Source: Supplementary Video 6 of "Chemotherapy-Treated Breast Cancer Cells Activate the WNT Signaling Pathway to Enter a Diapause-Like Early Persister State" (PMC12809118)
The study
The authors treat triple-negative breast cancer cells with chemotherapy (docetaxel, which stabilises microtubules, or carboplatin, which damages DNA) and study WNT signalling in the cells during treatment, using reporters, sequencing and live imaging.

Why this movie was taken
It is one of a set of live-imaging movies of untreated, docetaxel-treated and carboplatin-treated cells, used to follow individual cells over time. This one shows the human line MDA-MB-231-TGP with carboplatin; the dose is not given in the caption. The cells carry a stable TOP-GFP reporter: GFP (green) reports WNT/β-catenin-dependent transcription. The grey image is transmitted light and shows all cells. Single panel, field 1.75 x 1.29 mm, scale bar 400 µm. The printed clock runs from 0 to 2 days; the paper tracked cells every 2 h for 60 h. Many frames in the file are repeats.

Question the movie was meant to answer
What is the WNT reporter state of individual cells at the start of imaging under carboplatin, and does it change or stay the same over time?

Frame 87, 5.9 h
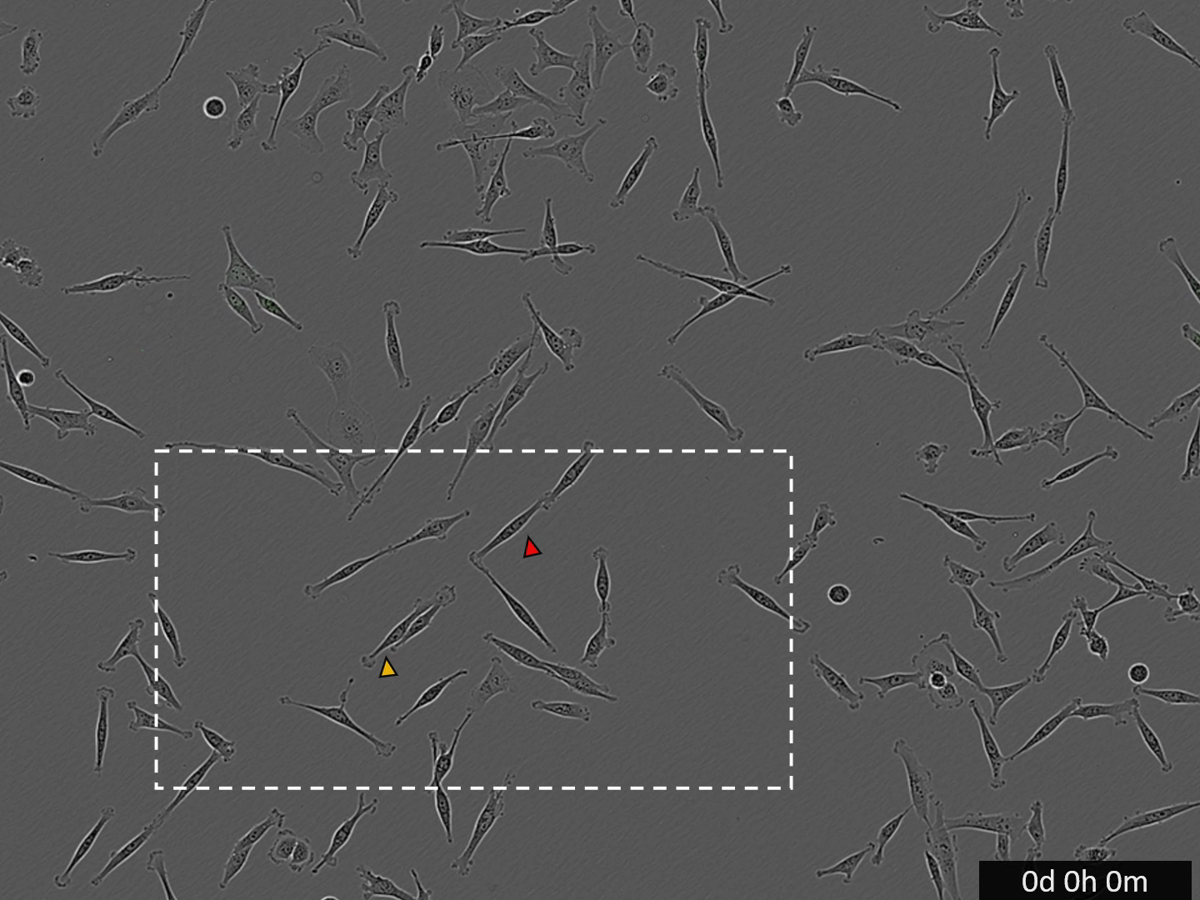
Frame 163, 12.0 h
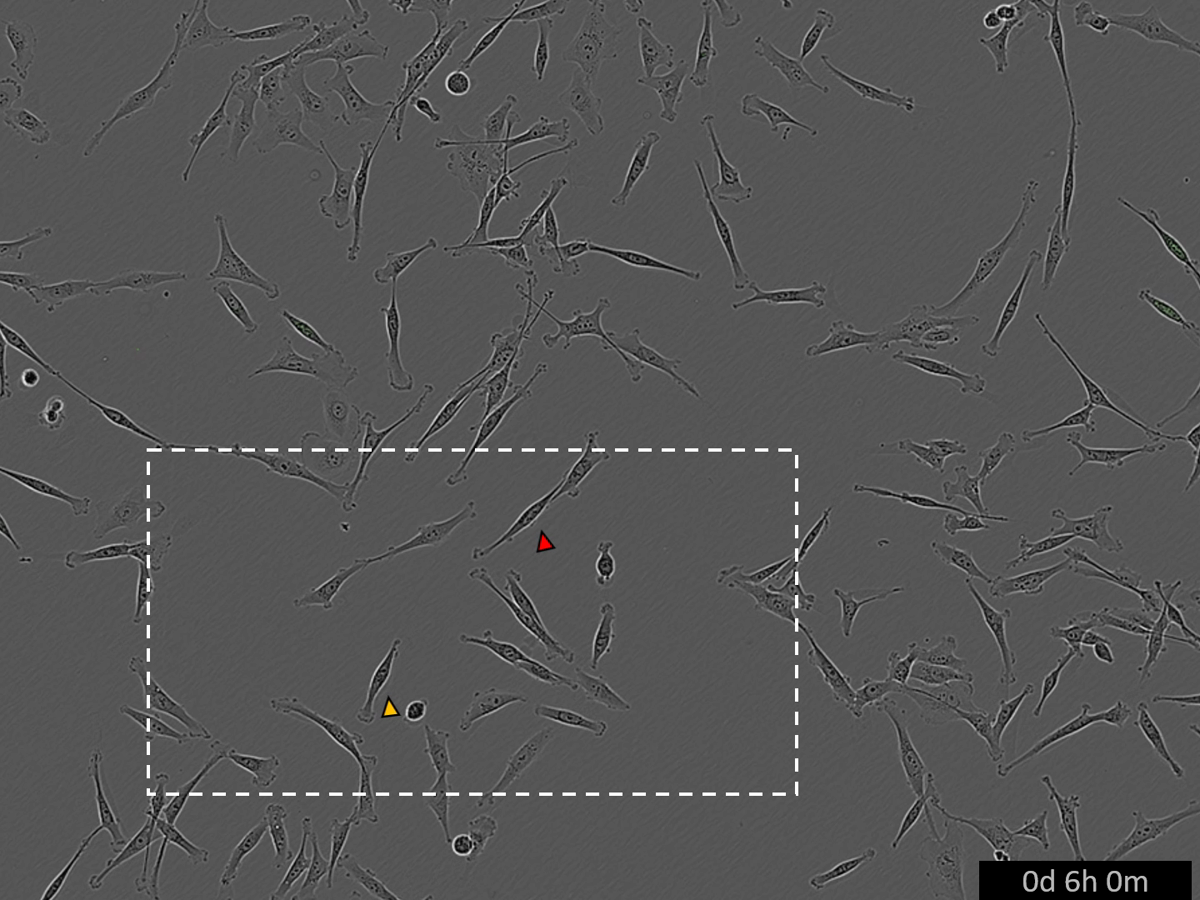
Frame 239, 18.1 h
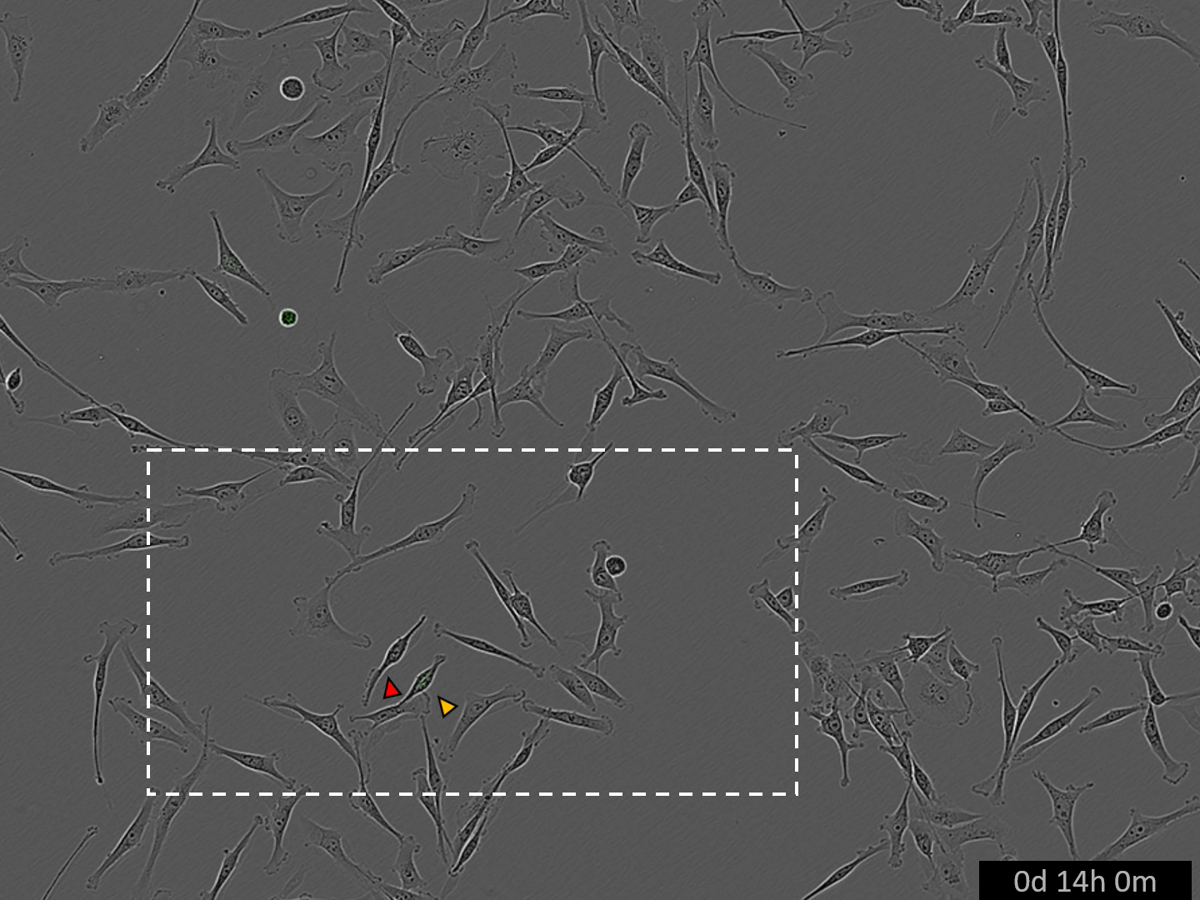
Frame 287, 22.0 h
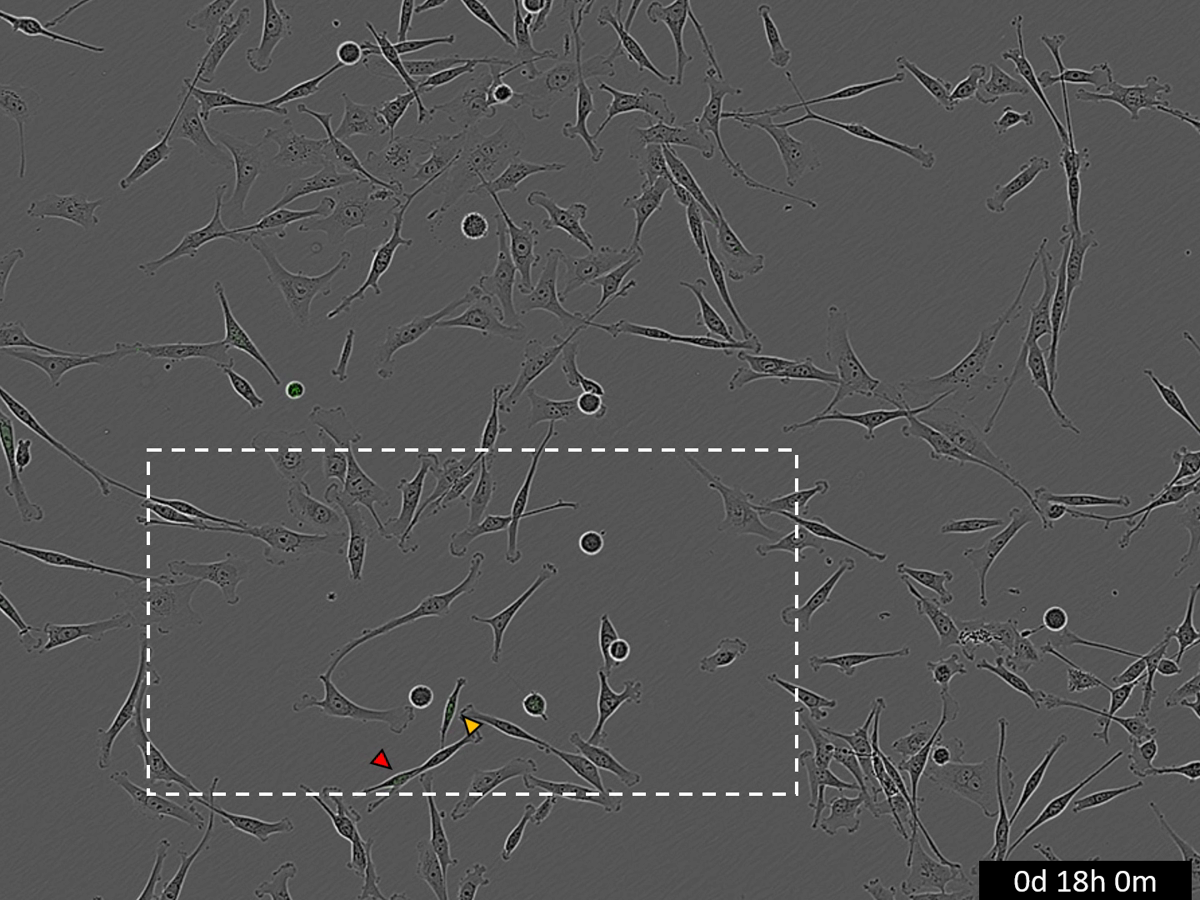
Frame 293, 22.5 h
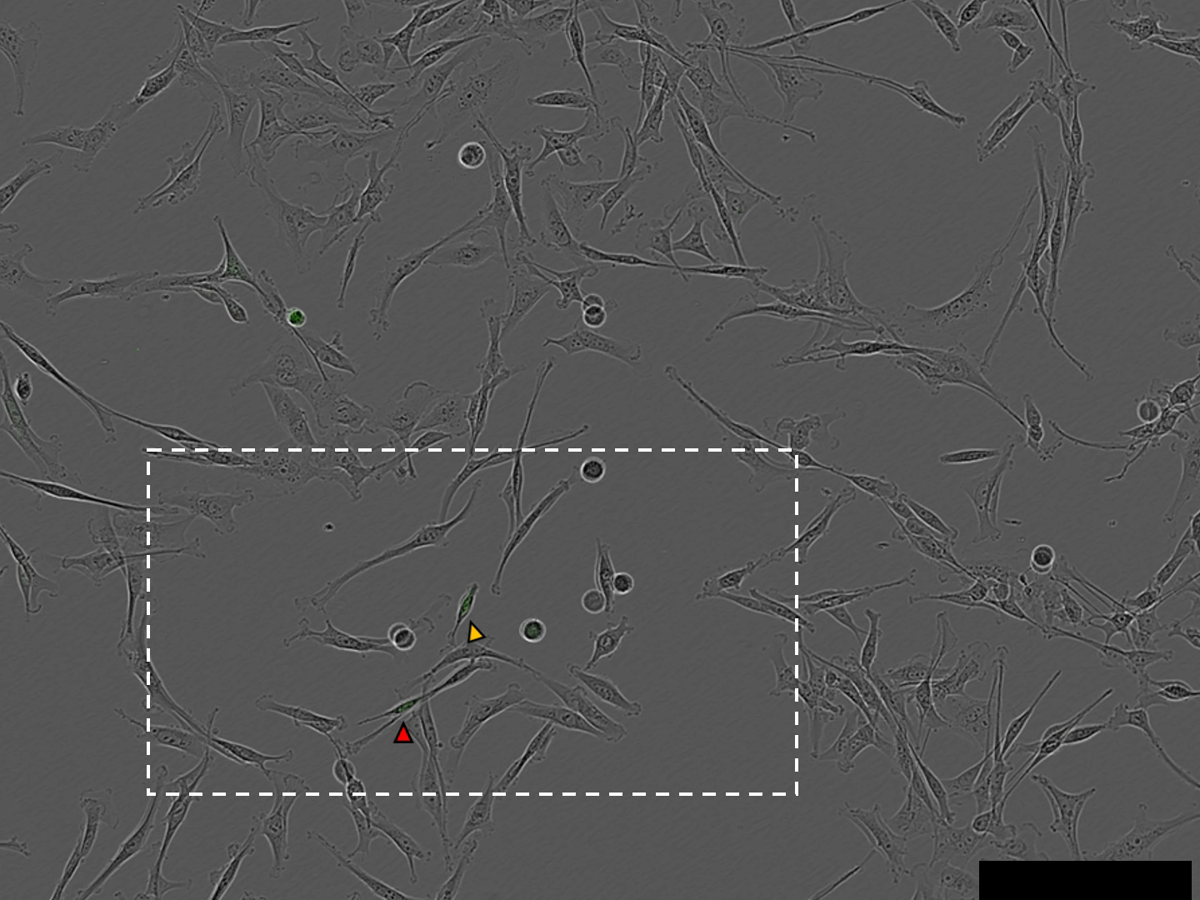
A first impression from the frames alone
A WNT-reporter-negative cell turns positive under carboplatin, and probably both daughters carry the new state. Seen: the cell is already spherical and shows no TOP-GFP at 6 and 8 h. It is faintly positive at 10 h and replaced by re-spreading bodies at 12 h. One spindle there is clearly positive at 14 h, and a second is faint at 16-18 h and clear by 22 h. Because the cell was equally round while negative, compaction cannot explain the gain. Inference: this is a real WNT-low to WNT-high change passed through a division, not selection of a cell that was already positive. The 2 h sampling misses the division, and a flat negative cell joins the cluster, so sisterhood is probable, not proven.

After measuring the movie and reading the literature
Dark rounded cell turns green; daughters unproven
In one of one cell checked, a rounded cancer cell under carboplatin with no visible WNT-reporter signal became faintly green by 10 hours, but its division was not recorded, its neighbours stayed dark for hours, and inheritance by both daughters is not shown.

Three tests that the inheritance claim needs cannot be run on this file: GFP below the display floor, the division itself, and lineage. What can be said concerns one cell.

That cell, followed after correcting stage jumps, rounds up by 6 h. It shows no green at 0-6 h, only a few halo pixels at 8 h, and clear but faint green inside at 10 h. The channel was not blank, because one weakly green cell elsewhere is measurable from 0 h. The gain is seen. WNT activation as its cause is inferred from the reporter.

Rounding may have helped. Two of three round cells measured by hand are green while round, and one is not. The cell was also slightly rounder at 10 h than at 8 h, although its area fell only 8%. The spread spindle at 14 h is brighter than the round cell, which speaks against compaction alone if that spindle is its descendant. The signal was not a steady rise: it dropped at 12 h and again at 16 h.

The inheritance claim is weaker. Between 10 and 12 h the cell is replaced by a group of three bodies, probably through division with a flat neighbour joining. None of the two other bodies is green at 12 h, and no green lies around the flat neighbour(s) at 14 h. A second green cell appears at 16 h beside a dark spindle. It may be a late daughter (0.35) or an independently activated neighbour (0.5).

The printed arrows cannot settle it. The red one passes from an upper-right pair, still present, to a spindle that yellow had marked, and later to a group cell; yellow probably switches too. The first table of green blobs shows none at these cells at 0 h, so the WNT-low start stands.

In three other movies, judged by eye, two show an arrowed cell gaining green, one untreated and one with docetaxel. None establishes a division giving two green daughters: the untreated case has an uncertain identity, and the docetaxel cell turns green about a day after rounding. Drug dependence is therefore untested.

The paper already reports the main point, with 55 of 100 WNT-high cells under carboplatin starting WNT-low and 34 of 100 untreated (Fig 4). Fig S5B shows an untreated track going from one arrow to two. What remains is one possible case of unequal timing in daughters. Raw GFP, 5-10 min sampling and a nuclear label would decide it.

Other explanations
(1) Compaction lifts sub-threshold GFP over the display floor. For: 2 of 3 hand-measured round cells are green while round, B is green at its roundest, and the sum falls 912 to 529 at 12 h. Against: area falls only 8% from 8 to 10 h; the spread spindle at 14 h reads 2281, if it is B's descendant; A round reads 0. As sole cause 0.2; as a contributor to the 10 h timing 0.5.
(2) The second green cell is a neighbour activated independently. For: 0 of 2 other bodies green at 12 h, no green at 14 h, D turns green nearby without a seen link to B, one spindle stays dark at 16 h. Against: half of a faint signal in a spread daughter could lie below the floor. 0.5.
(3) B re-spread without dividing. For: division unseen, B round for at least 4 h, longer than a usual mitosis (general knowledge). Against: the extra small body at 12 h. 0.3.
(4) A positive cell crawled in. Against: B itself is green at 10 h, and no other green blob lies nearby. 0.05.
(5) Autofluorescence. For: no mutant-site control found in the text searched. Against: signal persists in spread cells; Fig S5A includes a reporter-free line as background control. 0.05.
Rivals 1-3 can be combined.

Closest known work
Nearest: PMC12809118 (source, opened at passages): same movie and same WNT-low to WNT-high conclusion, 55 of 100 cells. Left as new: only the unproven unequal timing in two possible daughters, in one cell. PMC8340846 (opened at passages): same group, 7TGP reporter and carboplatin resistance in TNBC cells, GFP within 12 h of GSK3 inhibition by flow cytometry; no lineage imaging in the passages read. PMC12469175 (opened at passages): cisplatin time-lapse lineages with states inherited over 2-3 generations; fates, no WNT reporter. PMC9395189 (opened at passages): stable WNT reporters lag and accumulate; quail embryos, no drug. PMC4874687 (abstract in a check, not opened): cyclin Y family enhances WNT signalling in mitosis; a lead only.

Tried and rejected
Blank channel: rejected, weak green is measured elsewhere at 0-8 h. Apparent 60-70 px movement of B from 8 to 10 h: a stage shift, corrected. Global gain change at 10 h: rejected, the median cell disc stays 0.000. Automatic round-cell detection failed its positive control (missed B and D), so its 'all negative' result was discarded. One script gave no output, rerun as a check. Red arrow as one fast cell: rejected, the cells it left are still in place. Withdrawn from my first draft: that other round cells in general stay dark (only A was measured as dark), that the green cell rises steadily, and that untreated SV2 is a firm repeat.

